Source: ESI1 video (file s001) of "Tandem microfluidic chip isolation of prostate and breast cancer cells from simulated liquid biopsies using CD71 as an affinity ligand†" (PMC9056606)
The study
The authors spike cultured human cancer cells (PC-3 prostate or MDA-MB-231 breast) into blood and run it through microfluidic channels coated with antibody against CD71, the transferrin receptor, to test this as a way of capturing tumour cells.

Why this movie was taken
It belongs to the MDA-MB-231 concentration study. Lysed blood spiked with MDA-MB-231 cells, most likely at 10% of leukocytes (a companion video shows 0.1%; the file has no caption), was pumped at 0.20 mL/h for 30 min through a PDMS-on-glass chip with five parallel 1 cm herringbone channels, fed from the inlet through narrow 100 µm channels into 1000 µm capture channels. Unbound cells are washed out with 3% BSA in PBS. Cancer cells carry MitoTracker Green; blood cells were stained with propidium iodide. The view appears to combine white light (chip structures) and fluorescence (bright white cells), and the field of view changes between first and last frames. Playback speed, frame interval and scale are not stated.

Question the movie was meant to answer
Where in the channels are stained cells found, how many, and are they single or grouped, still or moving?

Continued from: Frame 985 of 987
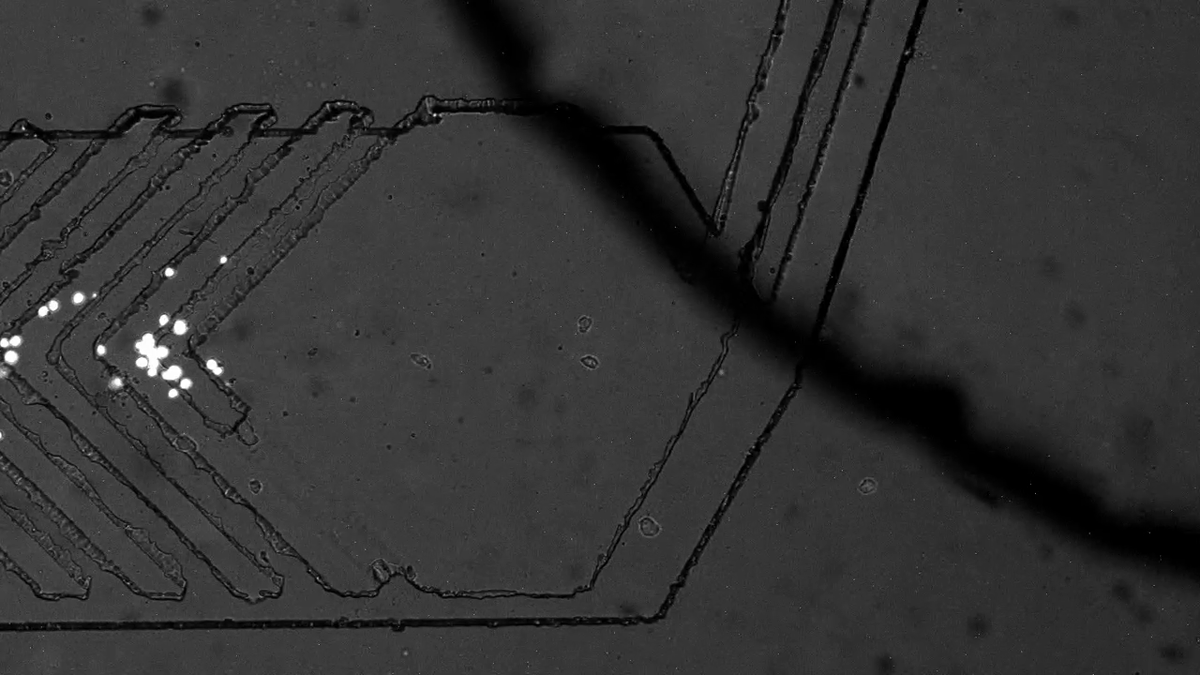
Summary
MDA-MB-231 cells typically carry abundant CD71 to import iron, so antibody-coated walls should hold them when bonds form faster than shear breaks them. The movie surveys cells that have come to rest; because the stage travels, frame numbers mark places rather than a capture time course, and real times are unknown. The central channel holds a dense mass of round cells at its mouth (frames 1, 543). The outer upper channel holds patches (261) that dwindle downstream (385), and its neighbour retains cells mostly upstream (509). Beyond the central mass, branching clusters (597) thin along the midline (633–691). The channel below the centre carries its densest crowd at its entrance (797–861), while the outermost lower channel holds few cells, still grouped at its last apices (985). Fluid still moves: unstained bodies drift through the outer upper channel past held cells (99–165), and one stained cell travels to an outlet past held neighbours (741–771). Upstream depletion by CD71 binding fits most channels, but settling, grooves and cells snagging each other probably contributed.

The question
The movie answers partly. Location is clear: stained cells occupy all five channels, most heavily the central one and the one below it, mainly along groove apices and upstream (frames 543, 597, 861), with few in outlet chambers (691, 985). Numbers are only estimates, from over a thousand in crowded channels to far fewer in the outermost lower one, because saturation and overlap prevent counting. Cells occur as singles, pairs, clumps and dense crowds. Nearly all are still during stage pauses (581, 621, 887), at least some of them against moving fluid (99–165, 741–763); the clear exceptions are one stained cell travelling to an outlet (741–771) and a faint streak in a feeder (27–33). Other streaks (595) are stage motion. Without colour, the movie cannot tell cancer cells from leukocytes, or prove CD71 binding. A companion survey of a similar chip, probably the 0.1% sample, shows far fewer bright cells, mostly singles, pairs and short rows. If staining and exposure match, most bright cells here are probably cancer cells.

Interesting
First, cells gather at midline apices and stop abruptly where the grooves end (633, 985). The sparse companion chip shows cells at apices too, so crowding is not needed, yet in another companion movie cells lie mainly along both sides, so groove shape alone may not set their position. I am confident of the pattern, not the cause; compare grooved and flat channels, each with CD71 or isotype-control antibody.

Second, cells form round-celled branching networks and compact clumps, including a pack in a narrow feeder (1, 597). Early arrivals may snag later ones, or aggregates may arrive preformed. The companion's lack of large clumps favours a role for cell concentration. Confidence is moderate; film loading from the start, vary cell concentration, and compare filtered or EDTA-treated suspensions, checking that CD71 survives.

Third, two channels hold more cells below the midline (597, 839), yet the outermost lower one shows no clear bias (985). Local flow or groove asymmetry is likelier than a shared tilt, with low confidence, since few cells lie there. Track beads, then rotate or reverse the chip; two-colour imaging would show whether cancer cells and leukocytes share the bias.

